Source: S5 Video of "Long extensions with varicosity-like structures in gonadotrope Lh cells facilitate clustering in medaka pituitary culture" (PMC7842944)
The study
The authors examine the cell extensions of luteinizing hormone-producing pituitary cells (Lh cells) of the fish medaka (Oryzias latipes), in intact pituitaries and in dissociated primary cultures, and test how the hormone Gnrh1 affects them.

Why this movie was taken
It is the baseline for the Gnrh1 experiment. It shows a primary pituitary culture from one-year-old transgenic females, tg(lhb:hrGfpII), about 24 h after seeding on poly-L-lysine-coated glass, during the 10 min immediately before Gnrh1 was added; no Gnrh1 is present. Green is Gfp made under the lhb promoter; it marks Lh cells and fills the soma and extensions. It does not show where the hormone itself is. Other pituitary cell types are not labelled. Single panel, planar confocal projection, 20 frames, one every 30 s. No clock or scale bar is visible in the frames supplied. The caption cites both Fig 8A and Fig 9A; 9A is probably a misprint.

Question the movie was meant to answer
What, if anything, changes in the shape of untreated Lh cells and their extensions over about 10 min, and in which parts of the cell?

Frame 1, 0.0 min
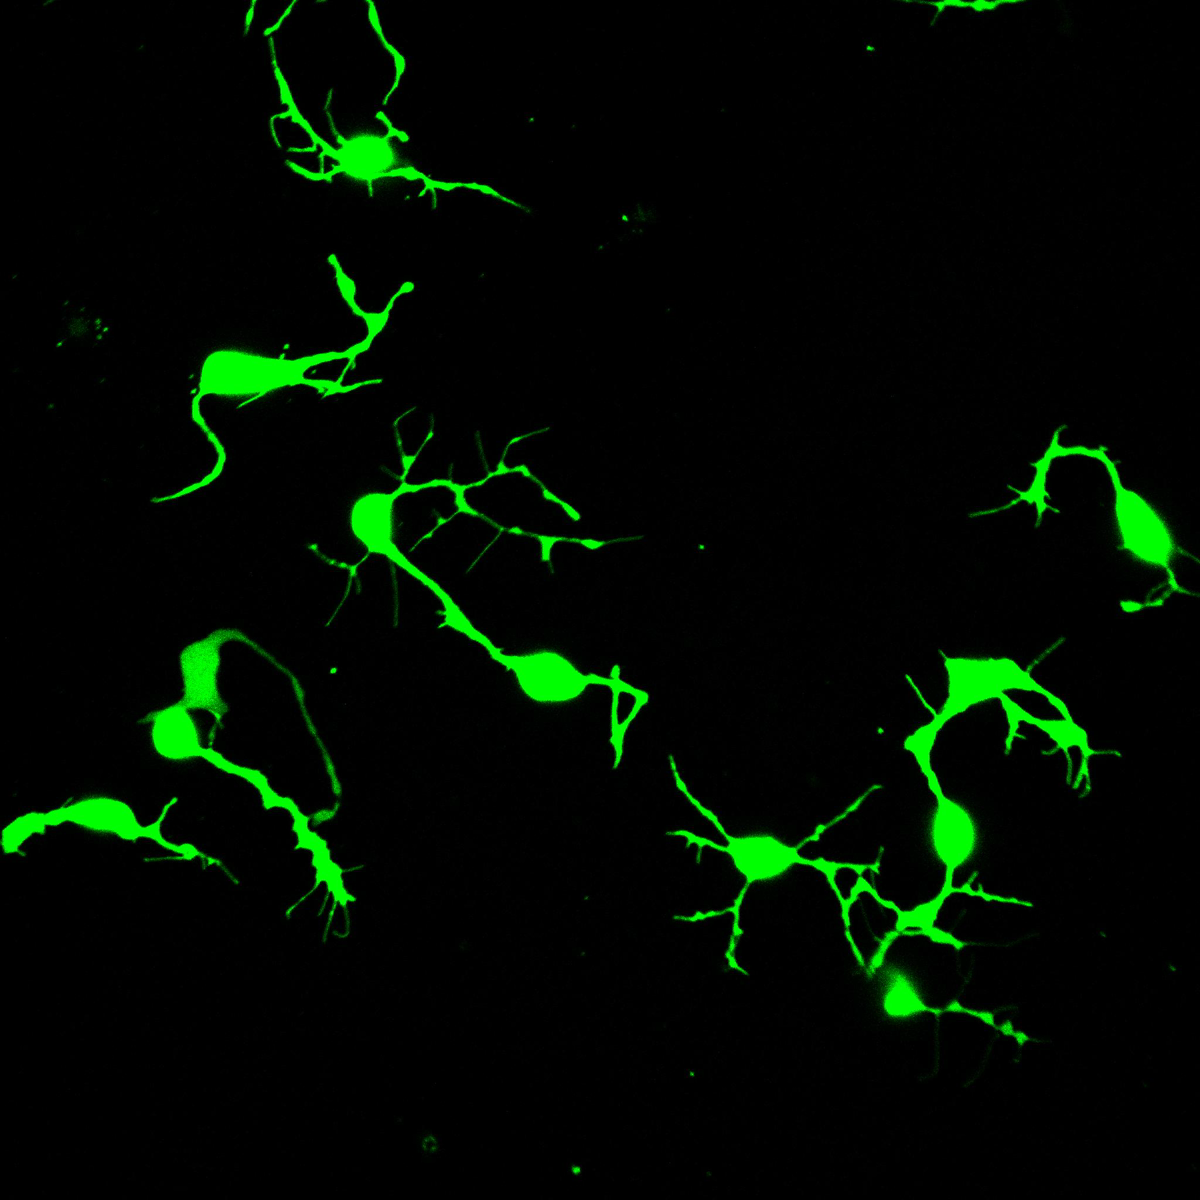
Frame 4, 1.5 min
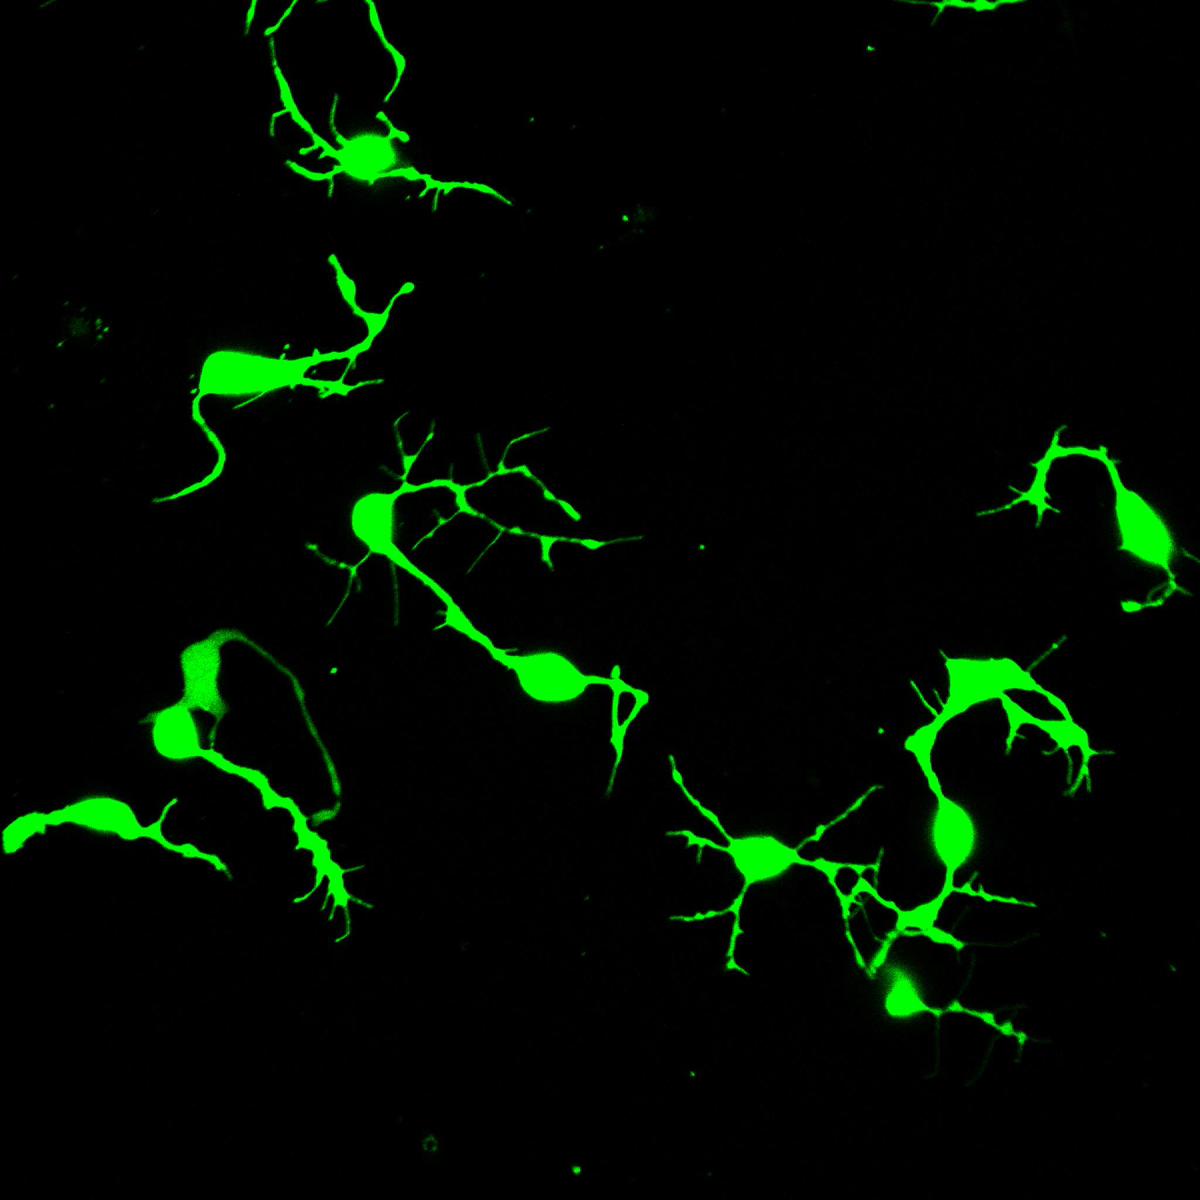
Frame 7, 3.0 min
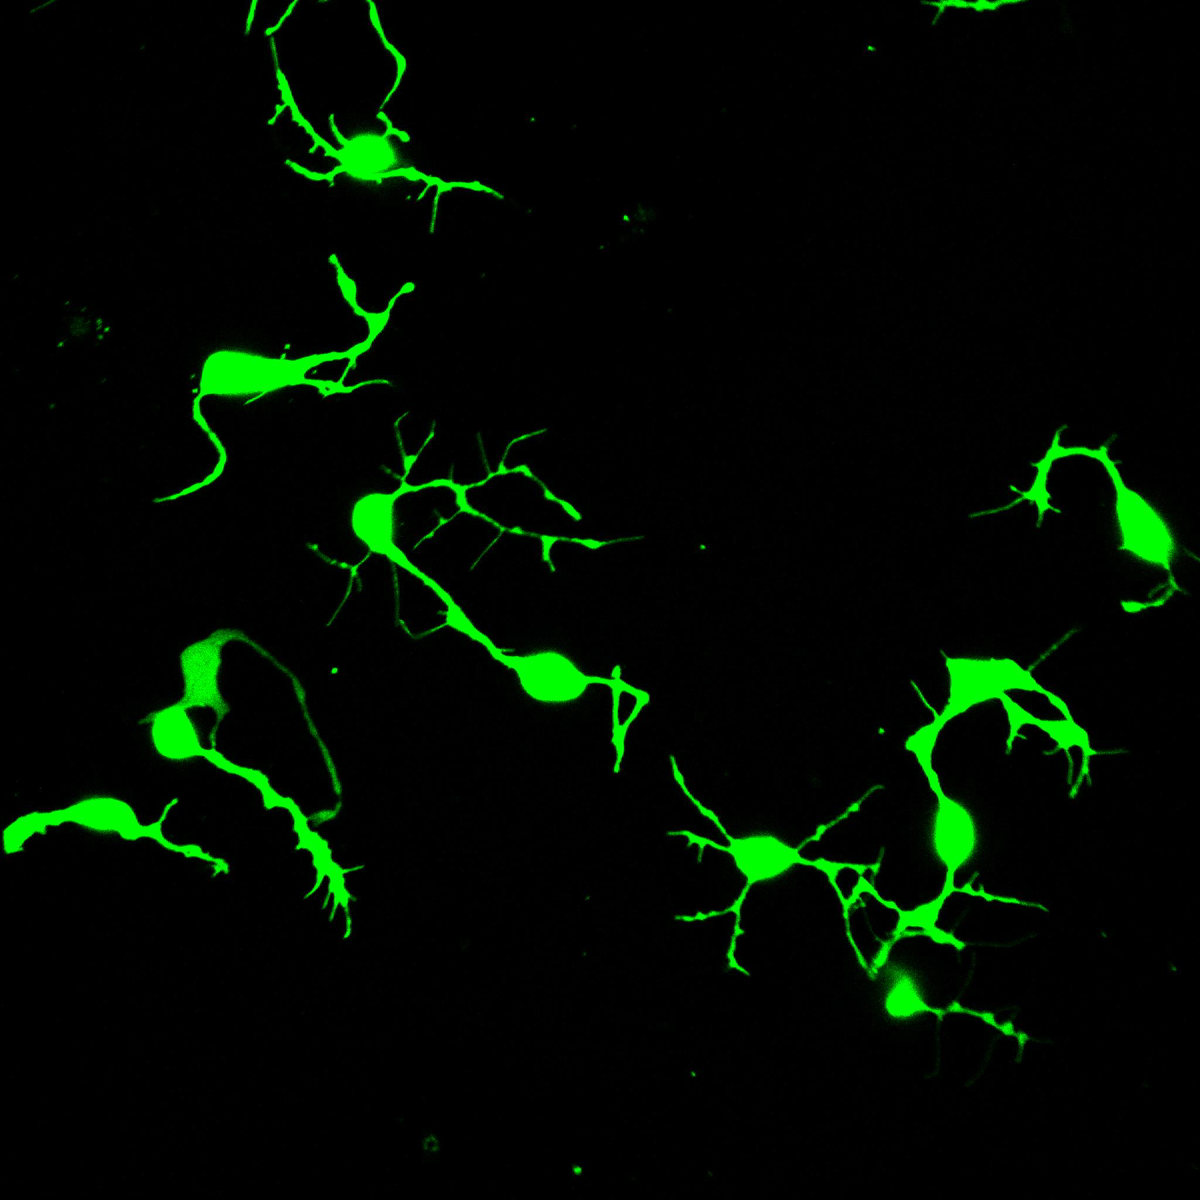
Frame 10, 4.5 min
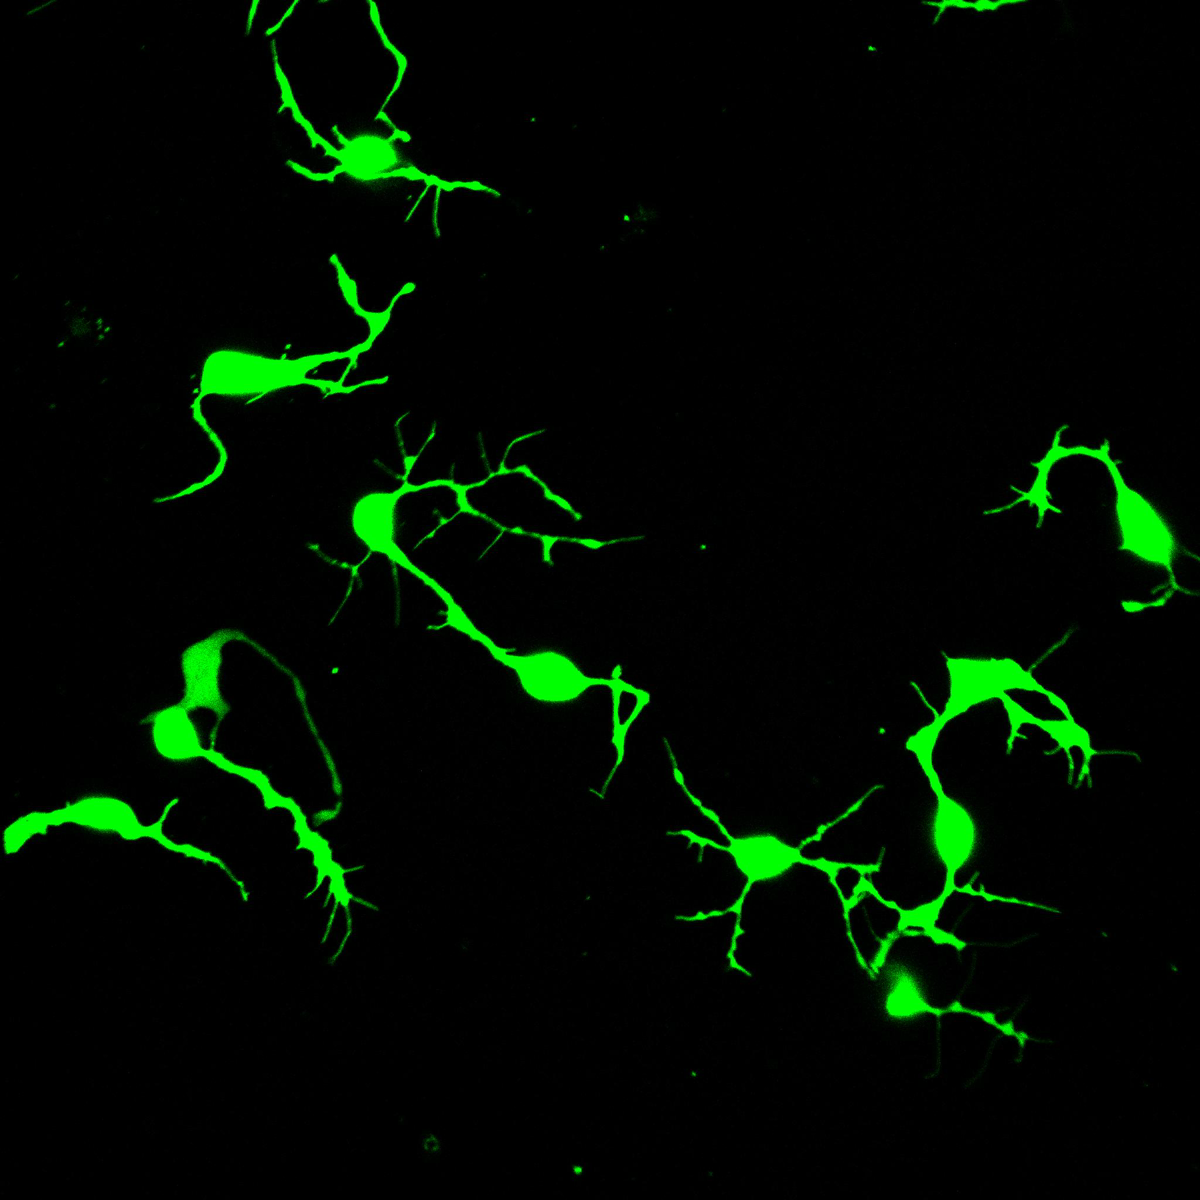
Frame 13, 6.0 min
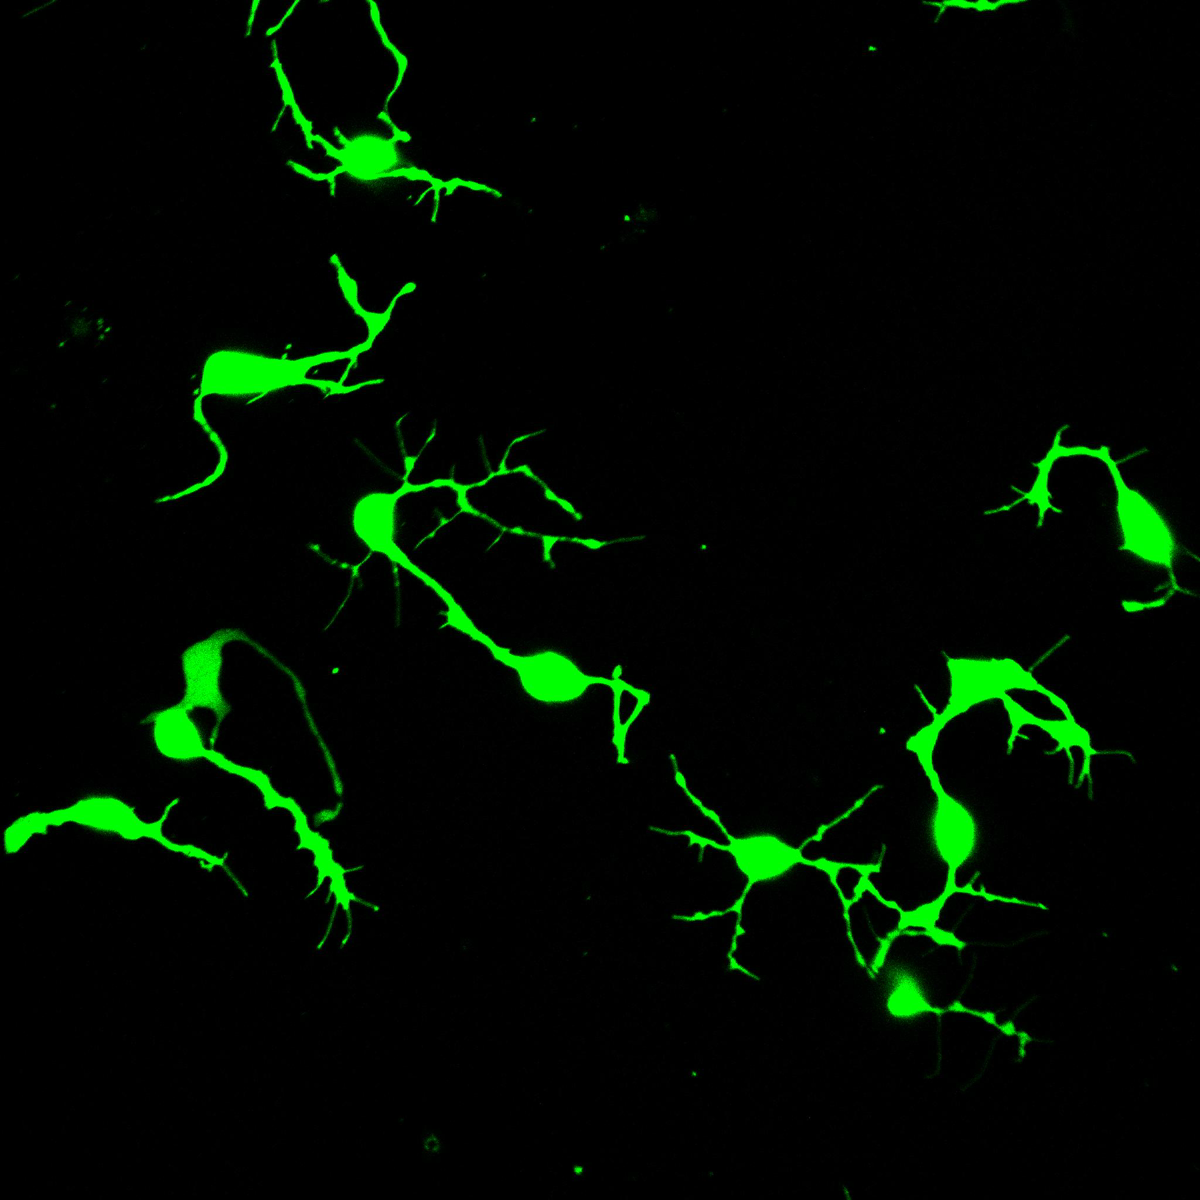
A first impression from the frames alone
Two endings may extend in pulses every 2 to 3 min, each at its own tempo. Seen by eye: the looped process is longest near 1.5, 4.5, 6.5 and 9.5 min and falls back to nearly the same blunt foot near 3.5, 6.0 and 8.5-9.0 min. The spindle cell's filament is long or freshly regrown near 2.0-2.5, 4.0, 6.0 and 8.0 min, with a knob or short end between. The notes call these reversals; the spacing and the repeated return to one minimum suggest a local relaxation cycle rather than random growth. Inference: actin build-up, failed adhesion and reset could pace it, or local calcium pulses. Only about four cycles each are visible, so chance remains a serious alternative.

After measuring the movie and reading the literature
Cell tips regrow repeatedly, but no rhythm shown
Two hormone-cell endings really do shoot out and pull back thin filaments several times in ten minutes, but their timing is no more regular than chance growth and retraction would give, and the movie is too short to rule out a loose rhythm.

Untreated medaka Lh cells carry thin minor extensions. The question was whether two endings extend in pulses every 2-3 min, each at its own tempo.

The limit comes first. Twenty frames can reveal only a regular rhythm. My test found a synthetic 2.5 min sinusoid in 93% of trials and a regular sawtooth in 80%, but a sawtooth with 15% period scatter in only 26%. No other movie can help: S1 and S2 are taken every 3 min, and S3 and S4 are calcium-uncaging recordings.

The movement is real. There is only a smooth 3.45 px drift and stable brightness. Beyond its stub the looped process reaches 32, 49 and 52 px at 1.5, 4.5 and 6.5 min and falls to 7-8 px between. The last 'peak' is the end of the movie, leaving two intervals, 3.0 and 2.0 min. The spindle ending peaks at 2.0, 4.0, 6.0 and 7.5 min, but peaks shrink, several filaments sprout there, and stricter thresholds leave one peak. Some filaments bend or fade out of plane, so planar length is partly apparent.

A rhythm is not shown. None of 25 tip series exceeds shuffled growth steps in autocorrelation (loop p=0.29, spindle p=0.37). Shuffled series with three or more peaks have a mean interval near 2.5 min, the reported spacing, and interval regularity is ordinary (p=0.46, 0.13). Nor do these tips stand out by number of excursions: one of 25 with four or more peaks is expected by chance in 68% of fields. Their total travel is the largest (246 and 241 px, median 87), but they were chosen for moving.

Some measurements lean the other way. The loop's troughs vary little (p=0.008-0.037), two rises are abrupt, and its spectrum and AR(1) tests give p=0.034 and 0.044. These come from a tip picked by eye and several statistics, and a filament resorbed to the same stub must return to one length. I leave about 10% for a loose local cycle. Different tempos cannot be tested with two and three intervals.

The paper already says of this movie that minor extensions were 'dynamic; growing and retracting', and compares them with growth-cone filopodia. Figs 2, 4, 5, 7, 8, 9 and S1 Table contain no time course of tip length. Growth, shrinkage and bending are general in filopodia (PMC8960877; PMC2992051). Actin and calcium pacing are untested here.

Conclusion: genuine filopodial excursions, ordinary and already reported; pulsing not supported.

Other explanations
1. Local relaxation cycle (actin build-up, adhesion failure, reset): about 10%. For: loop troughs equal (7-8 px); 2 of its 3 complete rises gain 27 and 45 px in one frame, with slower falls. Against: first rise is gradual; only 2 intervals, 3.0 and 2.0 min; 0 of 25 series pass; spindle peaks decay. Low power for irregular cycles keeps it open. No actin or adhesion marker: mechanism untested.
2. Local calcium pulses as pacer: about 2%. No calcium signal in S5. In Fig 7, S3 and S4 calcium is evoked by laser uncaging; traces before the laser are flat for only about 25-45 s, too short to test.
3. Apparent length from motion in and out of the confocal plane or sweeping: contributes, but sole cause about 3%. For: fading ends, a spindle knob that looks detached in frame 11, threshold-dependent spindle peaks. Against: loop long and short states remain at thresholds 25-70.
4. Drift, bleaching, repeated frames: rejected.
5. Two distinct tempos: not testable with 2 and 3 intervals (means 2.5 and 1.83 min).
6. Special launching hot spots: count speaks against. Peaks per tip have mean 1.32, variance 0.89, and a tip with 4 or more is expected by chance in 68% of fields.

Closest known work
Nearest: PMC7842944 (source, opened in passages): same cells, same movie, growing and retracting minor extensions. Left as new: only per-tip timing, and that shows no rhythm.
PMC8960877 (opened in passages): filopodia of many cell types grow, shrink, sweep, bend and buckle; cites growth-cone tip sweeping near 0.016 Hz (about 1 min). Same: growth/shrinkage with bending. Differs: rotation, not length cycles; other cells.
PMC2992051 (opened in passages): filopodia in one cell grow, retract or pause at variable velocities. Differs: fibroblasts, mostly static lengths. Its references list Zhuravlev and Papoian 2009 on capping-protein noise and filopodial instability; PMC2710665 could not be opened, so only a lead.
PMC5595155 (opened in passages): GnRH-evoked filopodia in mammalian gonadotropes; evoked, not baseline.
PMC4713067 (abstract only): lamellipodial protrusion/retraction cycles in growth cones; different structure.
PMC3907062 (abstract only): oscillatory filopodial calcium in Xenopus growth cones; a lead for the calcium rival.

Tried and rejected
Root-to-tip tracing was replaced by length beyond the stub because side filaments took over the spindle trace. Nulls: shuffled steps with floor, AR(1) with floor, independent shuffle, two-state memoryless switching; no robust rhythm. Added for the final check: sawtooth power (80% regular, 26% and 9% with 15% and 25% scatter, 3% with 40%), false-positive rate 2.5%, and a Poisson test of peaks per tip, which removed my earlier 'hot spot' reading. Loop-spindle lag correlation: maximum 0.37 at 4 frames, not tested for significance. Period test in S1/S2 not attempted: 3 min sampling. Searches found no report of rhythmic gonadotrope filopodia, which is weak evidence of absence.

